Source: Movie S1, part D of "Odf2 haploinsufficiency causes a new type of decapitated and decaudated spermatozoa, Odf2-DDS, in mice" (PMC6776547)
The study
The authors made mice with one copy of the Odf2 gene disrupted (exons 6 and 7 deleted) and examined the structure, movement and function of their sperm. Odf2 is a cytoskeletal protein of the outer dense fibres, which surround the axoneme in the sperm tail. A mouse spermatozoon has a head and a tail; the tail is divided into neck, midpiece, principal piece and end piece.

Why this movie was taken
It is one of four clips comparing wild-type (+/+) and heterozygous (+/-) sperm at low (x20 lens) and high (x40 lens) magnification. This one is +/- with the x40 lens. The sperm are in a drop of culture medium, whose edge is mentioned in the legend. It is a single-panel light-microscope view with no fluorescent marker described; colours carry no reporter signal. The methods say movies were recorded at 30 fps for 15 s; the file has 149 frames, so its exact frame interval is uncertain. No clock or scale bar is visible.

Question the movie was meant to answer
What do sperm material and its parts from Odf2+/- males look like, which of it moves, how, and where does it go relative to the drop edge?

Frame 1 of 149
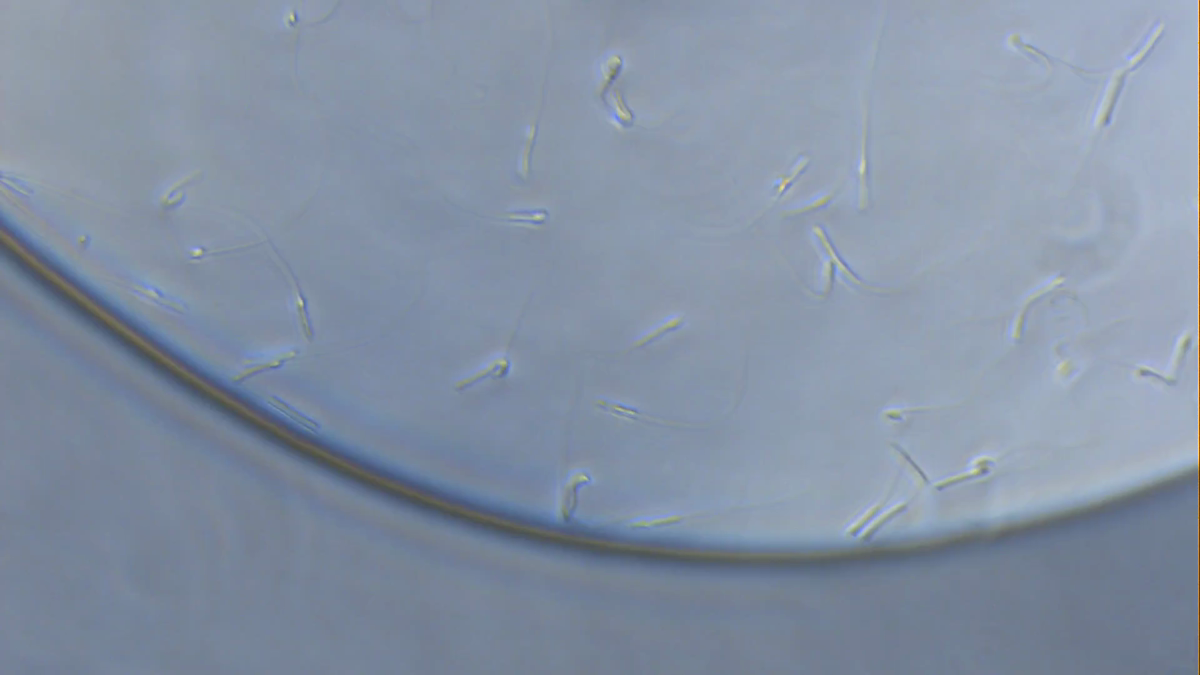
These are spermatozoa, and probably pieces of them, from an Odf2+/- mouse. A normal mouse sperm carries a hook-shaped head, joined by the neck to a midpiece sheathed in mitochondria, then a long principal piece and a fine end piece. Dynein motors slide the axoneme's microtubules to bend the tail. Outer dense fibres, which contain Odf2, stiffen and protect the axoneme, so the whole tail carries a travelling wave that pushes the head forward. The movie probes whether cells with one disrupted Odf2 copy remain whole, and which parts can still beat and travel.

Intact, extended sperm are hard to find here. Many cells appear as short, thick rods, probably midpieces, that taper to a faint thread, probably the principal piece, and several rods end without a recognisable hooked head. This suggests headless tails, although heads seen edge-on or out of focus could be missed. Other tails are sharply kinked or folded into hairpins. In the close-up, one folds where rod meets thread, with a bright knob there that could be a tight loop or a retained cytoplasmic droplet. Several pieces lie just inside the drop's edge, some nearly parallel to it. One frame cannot show whether they swam or drifted there, or which tails are beating.

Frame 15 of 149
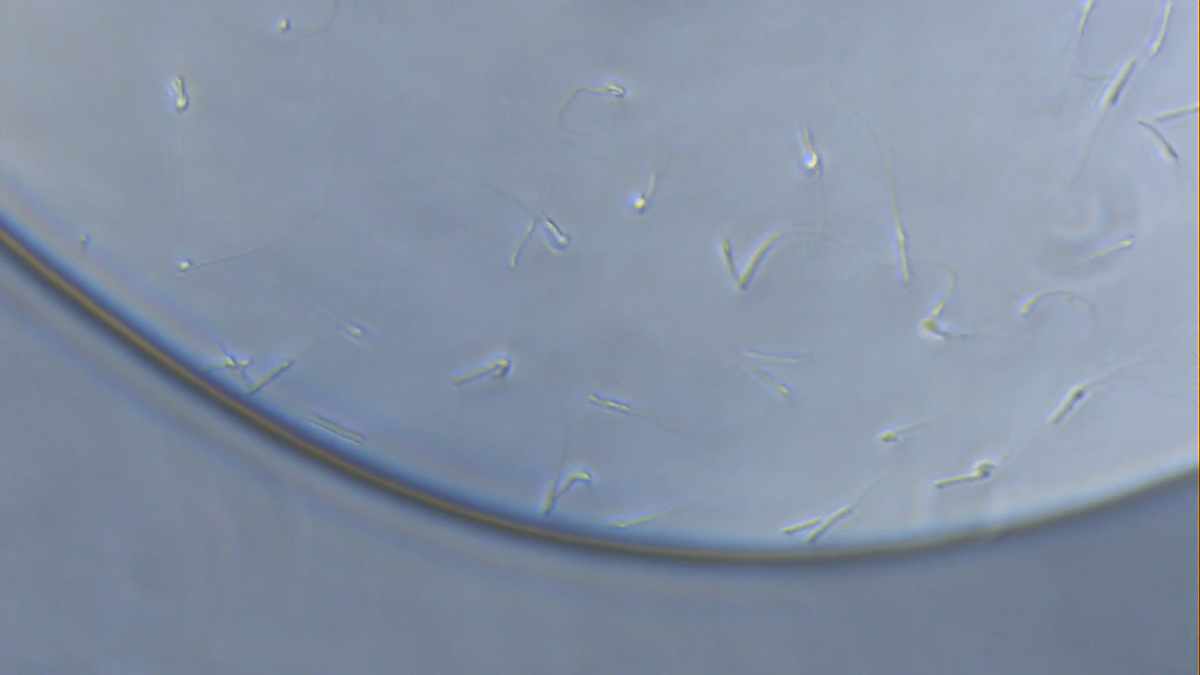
Some of these sperm tails are actively motile: their dyneins are still sliding microtubules and bending the axoneme. The clearest case is mid-drop, where a rod trailing a thread straightens, curves and curves the other way while advancing rod-end first by nearly two rod lengths, with no recognisable head. A neighbouring long tail also travels rod-first, its thread straight behind it. A compact, knob-ended piece goes farther than either, about two and a half rod lengths, knob first. Drift would not produce these bends or send neighbours in different directions. If the rods are midpieces, these tails can still generate thrust without an obvious head.

Others barely move: several kinked pieces keep their shape and place, so they are probably immotile or stuck. Near the top, two pieces touching or overlapping at first come apart, which could be two cells separating rather than one breaking. A different knob, mid-drop, caps two side-by-side lines, which could be a tight hairpin or a droplet caught in a bend. At the drop's edge, a few pieces slide along the boundary and stay inside it.

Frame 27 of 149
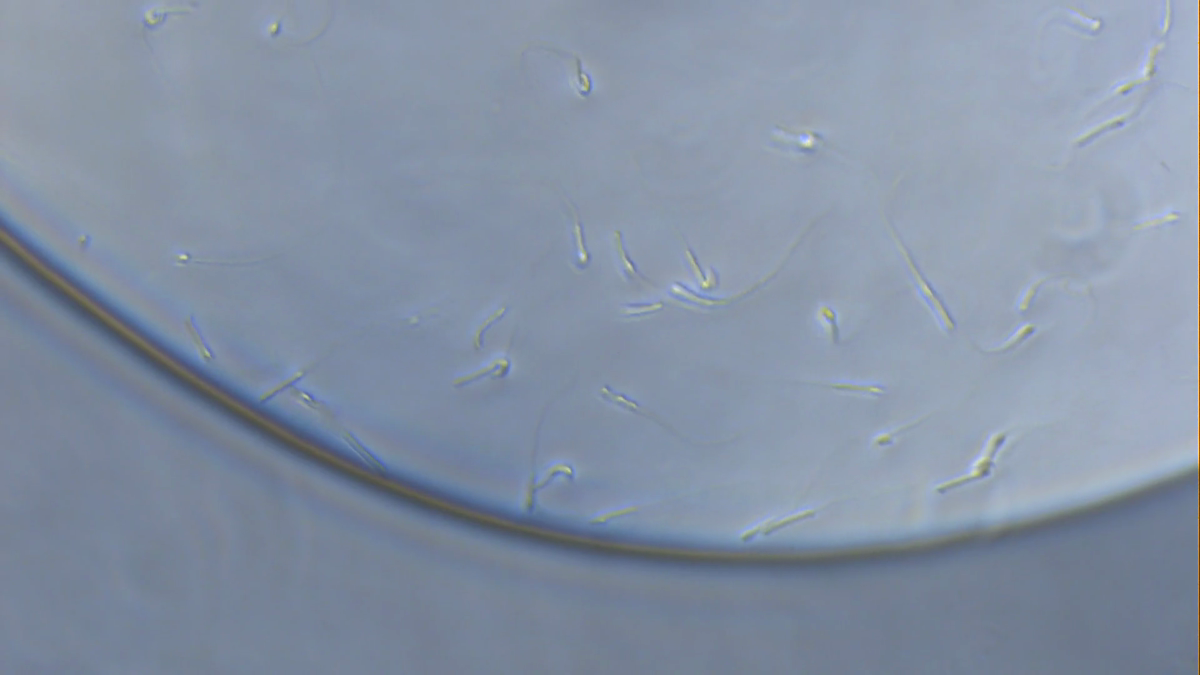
Folding does not silence these tails: some knobbed or folded sperm still swim, with the bend leading. One beside the mid-drop V-shaped piece advances steadily knob first by nearly two rod lengths, its arm and thread trailing. Another, which overlapped a neighbour at first, leaves in a different direction from it. The axoneme behind the fold is probably still beating and pushing the fold forward, so bending here looks like a fault of shape more than of motor activity. This qualifies the earlier link between kinked and immotile.

The long, extended tail also goes on swimming rod first, the rod swinging to one side and back as bends pass along it. The V-shaped piece opens into two cells: its short arm shortens as it tilts, lengthens again and swings clear of the longer tail, whose thread is fully extended behind it. The V was only a meeting of two tails, not one kinked cell.

Other folded pieces stay put, probably stuck or inactive. A rod swims up to one near the edge and overlaps it, so that fold has not opened. Pieces at the boundary slide along it without crossing.

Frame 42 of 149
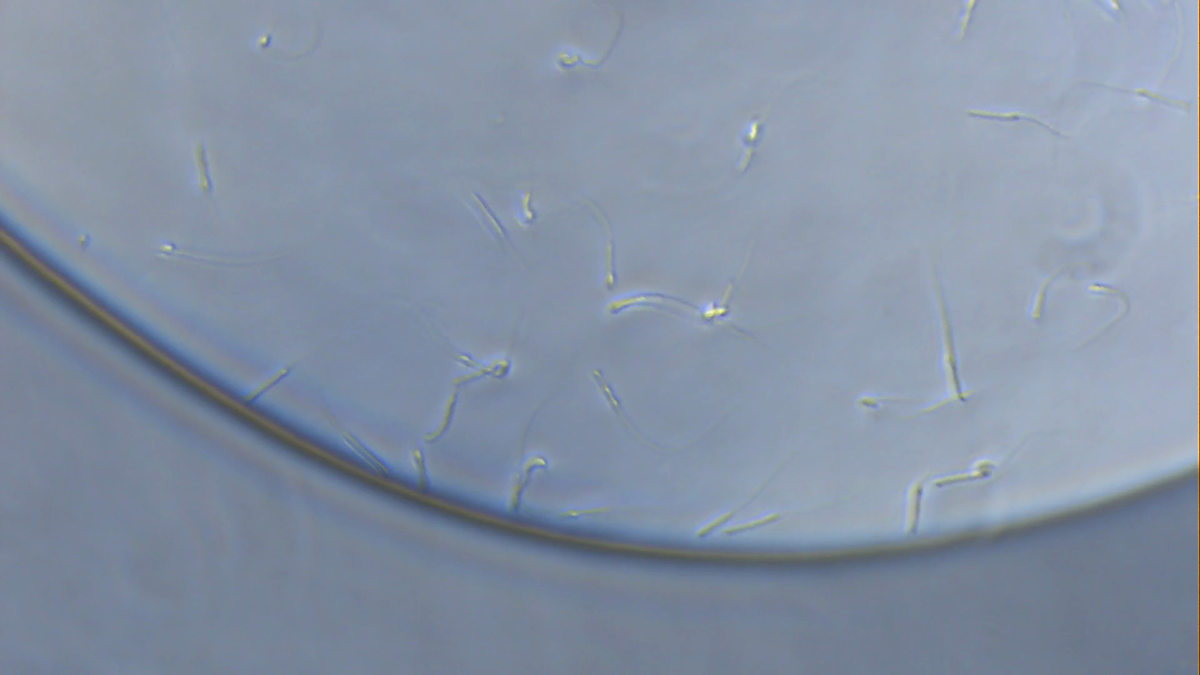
Contact between these sperm is mostly temporary, and a newly formed V shows it again. A knobbed, bright-ended piece comes to rest against the longer of the two tails that made the earlier V. The long tail then draws its rod away, its curvature reversing as it goes, while the bright-ended piece stays almost in place and only the long tail's thread still passes beside it. A compact knob-ended sperm then swims across to that stationary piece and overlaps it, travelling farther than most neighbours. A folded tail can therefore still generate useful thrust.

The long extended tail keeps advancing with its rod leading, consistent with dynein-driven bends passing backward into the thread. Two fixed folds keep their shape while motile rods cross them and leave toward the boundary. Brushing contact does not open the kinks, so they are probably stable, held by a damaged tail structure or retained material.

The edge is not a one-way trap: one rod near it swims inward by more than three rod lengths, past a nearly stationary bent tail. No piece crosses the boundary, where surface tension probably confines them.

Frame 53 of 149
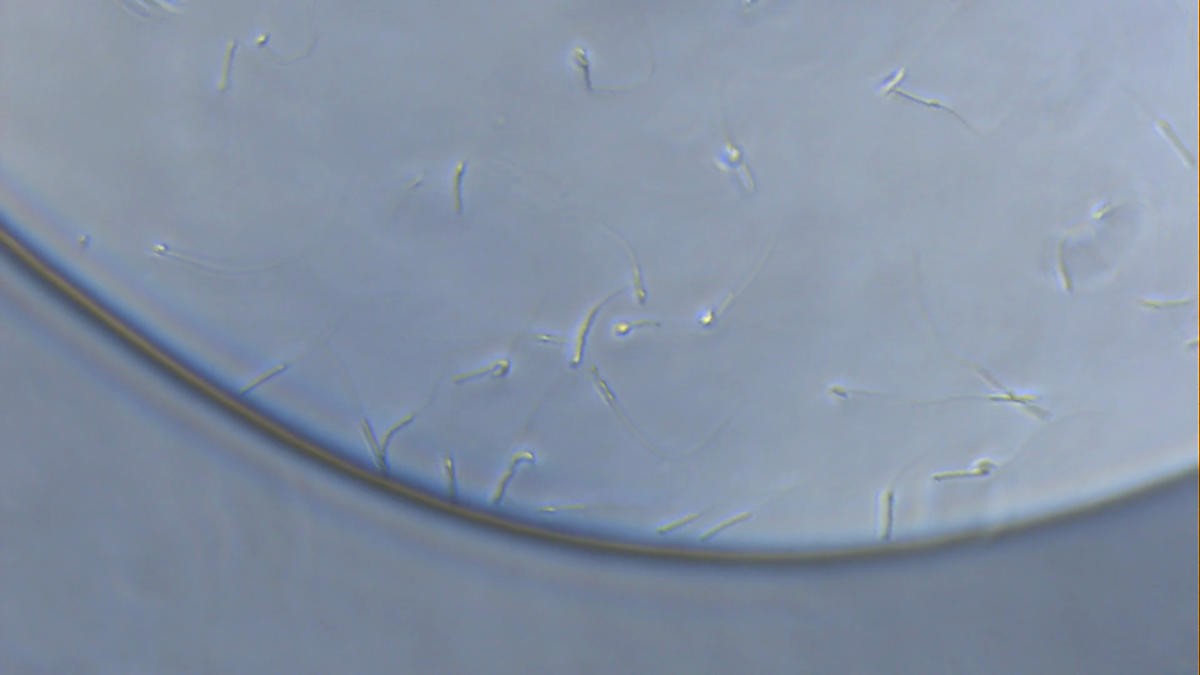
Beating can be seen directly in a principal piece: on a sperm crossing the upper drop, the thread behind the rod bends one way and then the other while the rod leads it forward by more than a rod length. Reversing bends in the thread are what dynein-driven sliding along an intact axoneme should produce.

Overlap again proves temporary. The compact knob-ended sperm leaves the stationary bright-ended piece on the far side and continues toward the curved long tail, knob leading, its outline shortening to a bright spot and lengthening as it probably tilts. A rod likewise crosses a fixed fold and swims clear, leaving the fold unopened.

The curved long tail advances rod first, then almost stalls beside a beaded, stationary rod. Its rod swings steeper, so beating and forward progress may be separating; an obstruction is possible. At the top, an anchored kinked tail reorients its rod without travelling far, so staying put does not always mean a dead axoneme.

One swimmer reaches the edge and bends there. Others slide along different stretches of it in opposite directions, so one uniform flow cannot explain them, and none crosses.

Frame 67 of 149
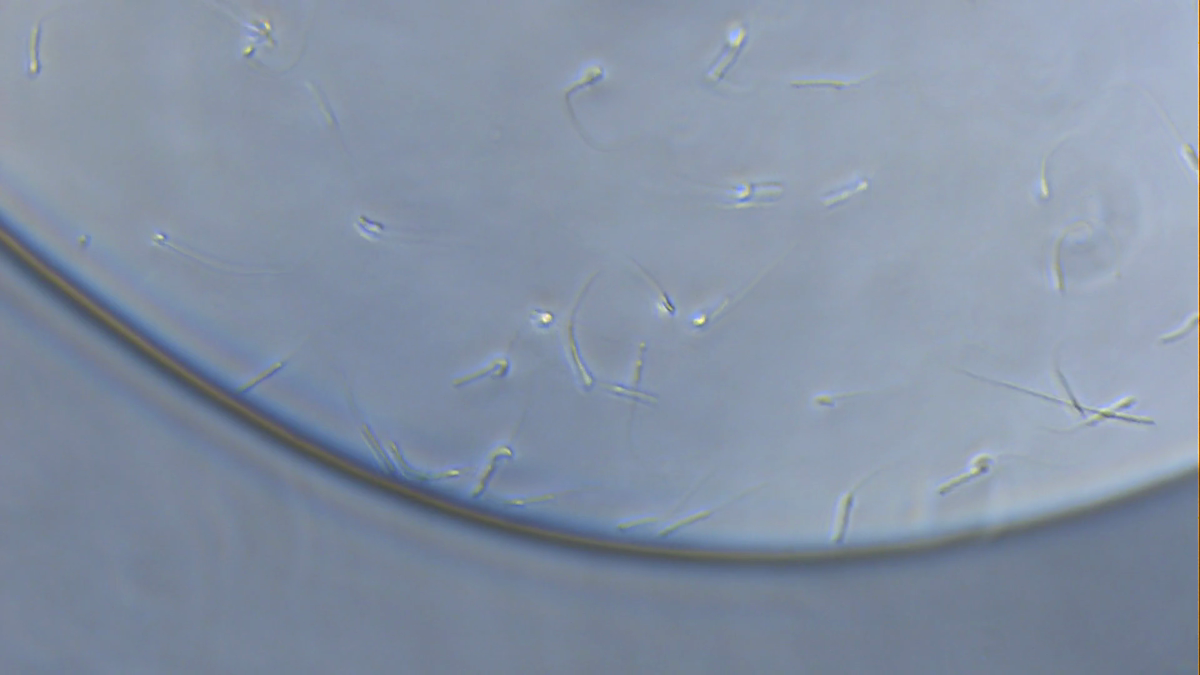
Several tails turn instead of going straight. The curved long tail reverses its curvature and swings its rod over, yet the leading tip advances less than half a rod length, so its bends mainly change its heading. Above it, a knobbed piece turns steadily with its thread curved behind it, and on the far side a short bright tail curves round through almost a half circle. An asymmetric beat would do this; in Kif9-mutant mouse sperm, an asymmetric waveform causes circular swimming (PMC7136151).

Meanwhile the compact knob-ended sperm crosses the curved tail and clears the far side, its knob blurring and sharpening as it changes depth. A small rod passes the tail's tip to reach the beaded rod called stationary earlier, which turns sharply, either through its own beating or a push.

A swimmer above and toward the edge from this group appears as a single rod, then a bright point, then a short piece with a doubled outline. It is probably tilting through focus; a doubled outline alone does not show a fold.

Along the edge, several pieces slide the same way, and a hooked fold creeps with them while a stuck fold nearby stays put. Another rod pivots almost parallel to the boundary, and none crosses.

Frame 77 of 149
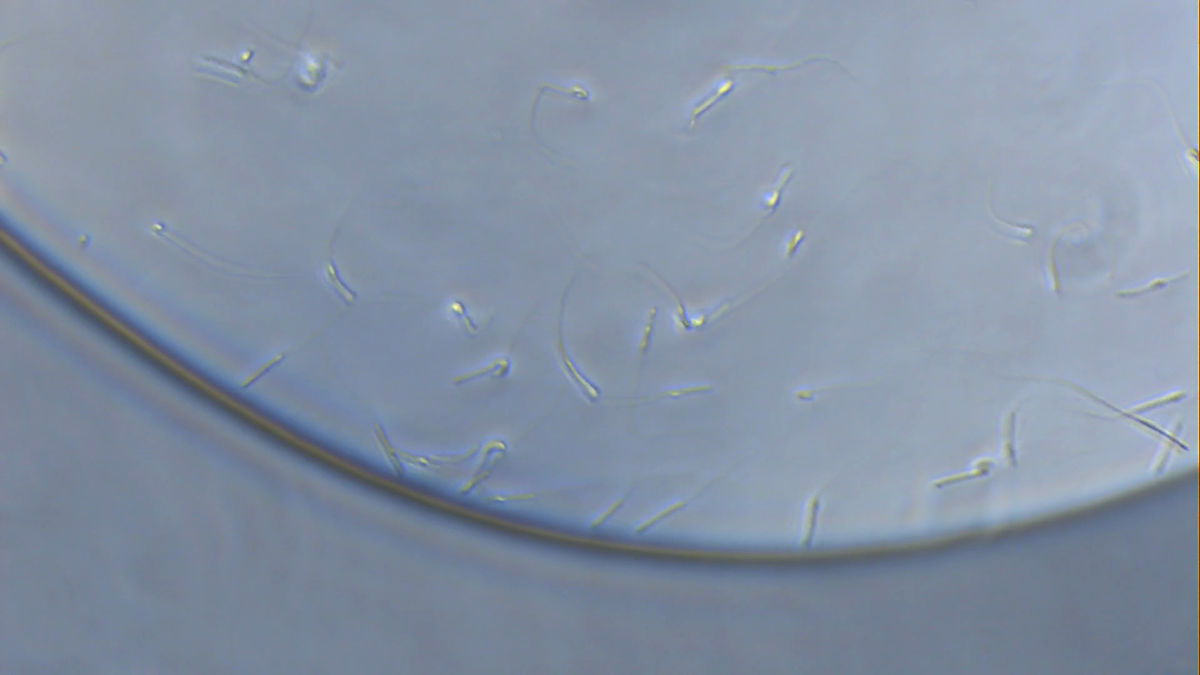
Many of these sperm seem to tilt and turn in three dimensions as they swim. A short piece above the central group alternates between a doubled outline and one narrow, shorter line while travelling about its own length. A fold rolling over could look like this, but so could one rod tilting through focus: the curved long tail's single rod also looks doubled in some frames, so paired lines do not establish two arms. The compact sperm, still knob-first, covers about one and a half rod lengths and repeatedly shrinks to a bright point, as expected when its short arm swings end-on. Near the top, a knobbed rod travels with its free end leading and the knob behind, so the knob does not always go first.

After the small rod moves clear, the beaded rod it crossed keeps swinging, favouring its own beating over a push. The curved long tail again gains little ground. A thread-bearing piece swims up to the bright-ended one, making another V from two cells.

Along the edge, several angled rods slide the same way past a stuck fold, and none crosses.

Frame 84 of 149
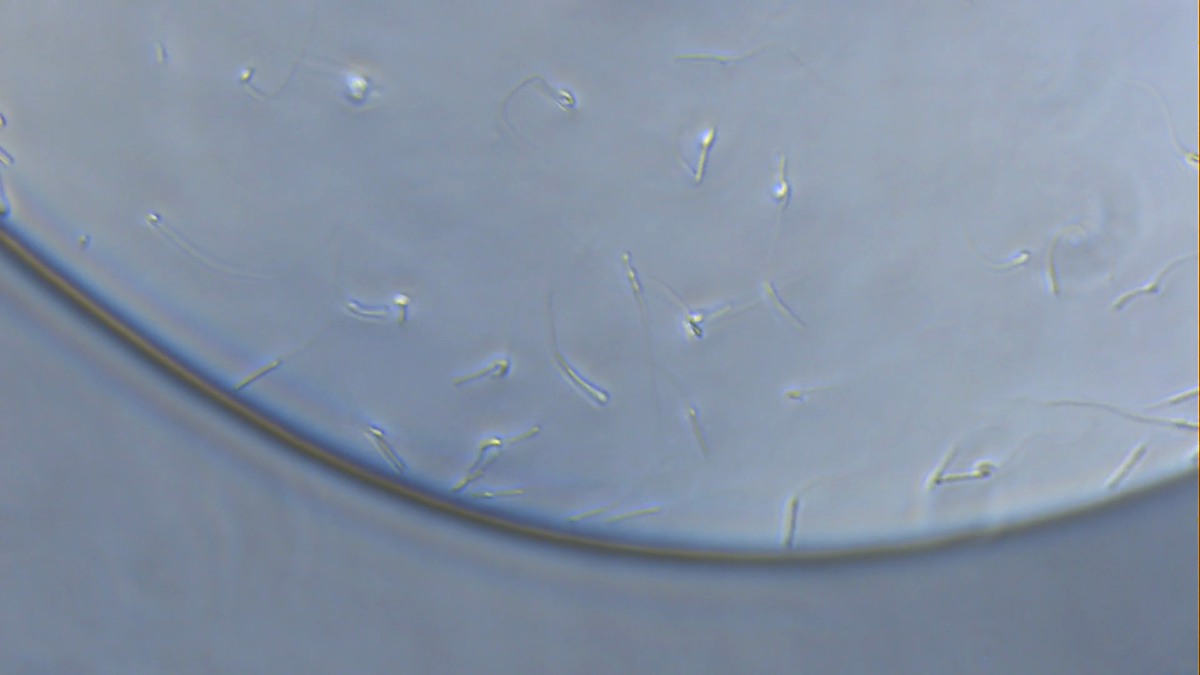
Beating now turns into clear progress in two tails beside the curved long one. A beaded rod there swings through vertical and moves away from the drop edge by about a rod length, its thread stretched out behind it. A second rod turns steadily from nearly parallel to the edge to pointing toward it. Opposite headings this close together argue for self-propulsion over flow. The curved tail's rod gains only a little ground, so thrust differs among tails that still bend.

The compact knob-ended sperm again blurs and shrinks to a point, then meets a curved rod that has been turning toward it, and the two overlap. At the top, a piece with a doubled outline leaves the kinked, knobbed one and narrows to a short rod, probably by tilting; whether it is folded is unclear.

Along the edge, several rods slide one way while another tail crosses the hooked fold the opposite way and emerges intact. Shared drift cannot explain both. Elsewhere a rod reaches a stuck fold without opening it, and none crosses the boundary.

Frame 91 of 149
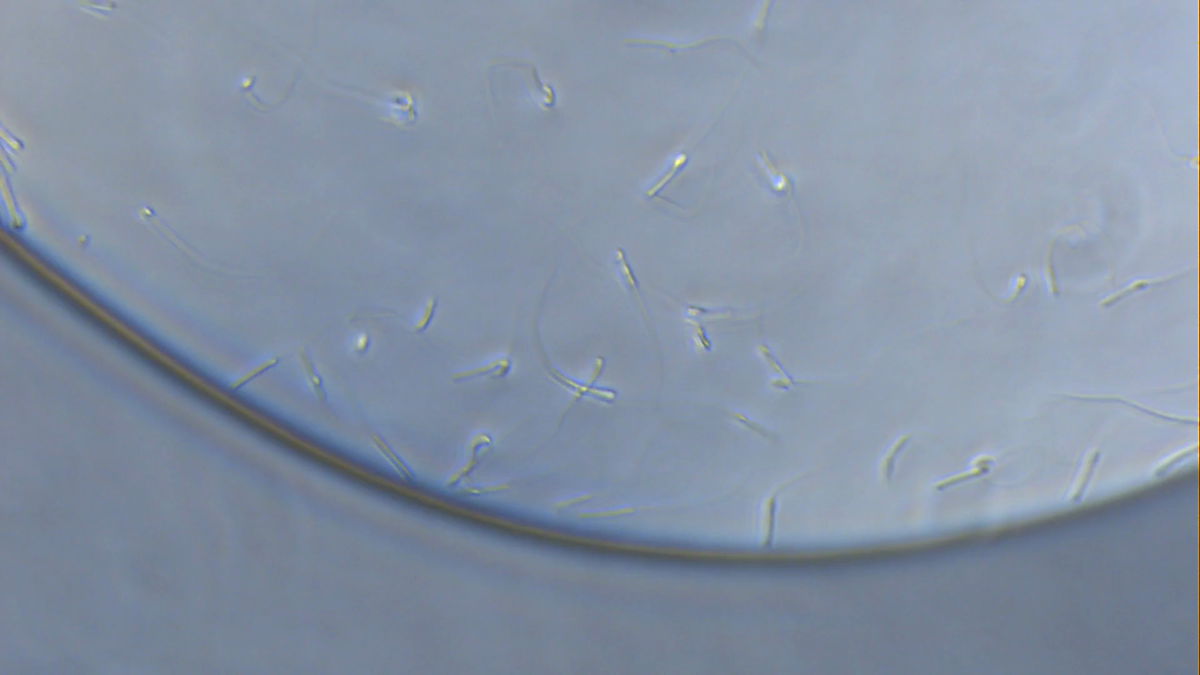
Encounters between these sperm keep ending in separation, which suggests that most contacts here do not make them stick. The compact knob-ended sperm and the curved rod overlap only briefly: the compact one emerges toward the drop edge, again shrinking to a bright point, while the other heads away as a single narrow, slightly curved line. That line had a doubled outline before, a change that tilt or focus could make without any fold opening.

Above mid-drop, the turning knobbed piece has swung its rod through about a full circle since early in the clip while shifting little, its thread curved behind it, so its beat still turns it but hardly carries it away.

Near the boundary, a rod leaves the hooked fold and swims inward rod first, its thread trailing, until it crosses the curved long tail. Another rod departs from a stuck fold and bends as it goes. Both folds keep their shape, so active neighbours do not straighten them, and the edge again does not trap every cell.

The curved tail bends more deeply but its tip hardly advances. The beaded rod, which progressed earlier, nearly stalls, so propulsion can fluctuate within one tail. A rod descending from above the group meets a small piece. None crosses the boundary.

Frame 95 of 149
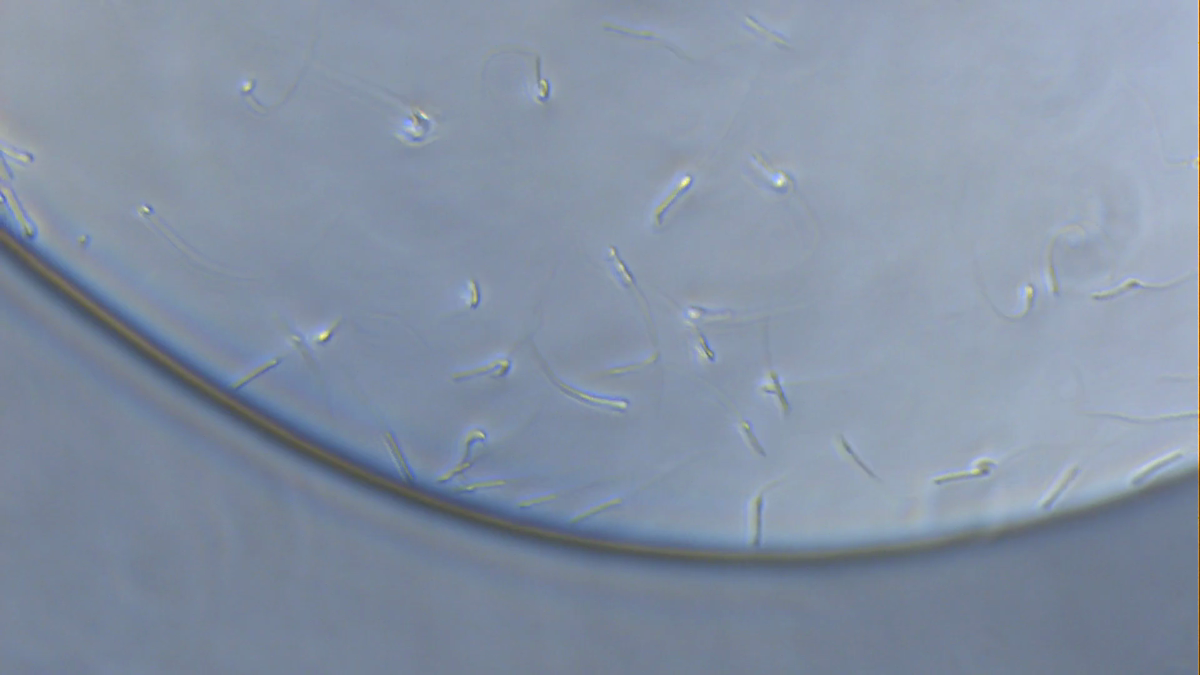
Steering in these sperm appears to come largely from the beating tail itself. The rod that was crossing the curved long tail passes clear, then curves and swings from steep to almost parallel with it before straightening toward the beaded rod's thread. Contact may deflect it, but the curvature suggests its dyneins are also bending the axoneme. Near the edge, another rod reverses its slant within a few frames, curving on the way while it shifts along the boundary, so strong bending survives in a short piece with no obvious head.

The compact knob-ended sperm moves on toward the edge and nears a small rod there. The rod it left swims away and shortens, as expected if it tilts out of the plane of view; rolling about its own length would not shorten it. At the top, a knobbed, apparently coiled piece also advances with its thread trailing, its outline changing as it turns or moves through focus.

The curved tail gains little ground, the folds hold their shape, and none crosses the boundary.

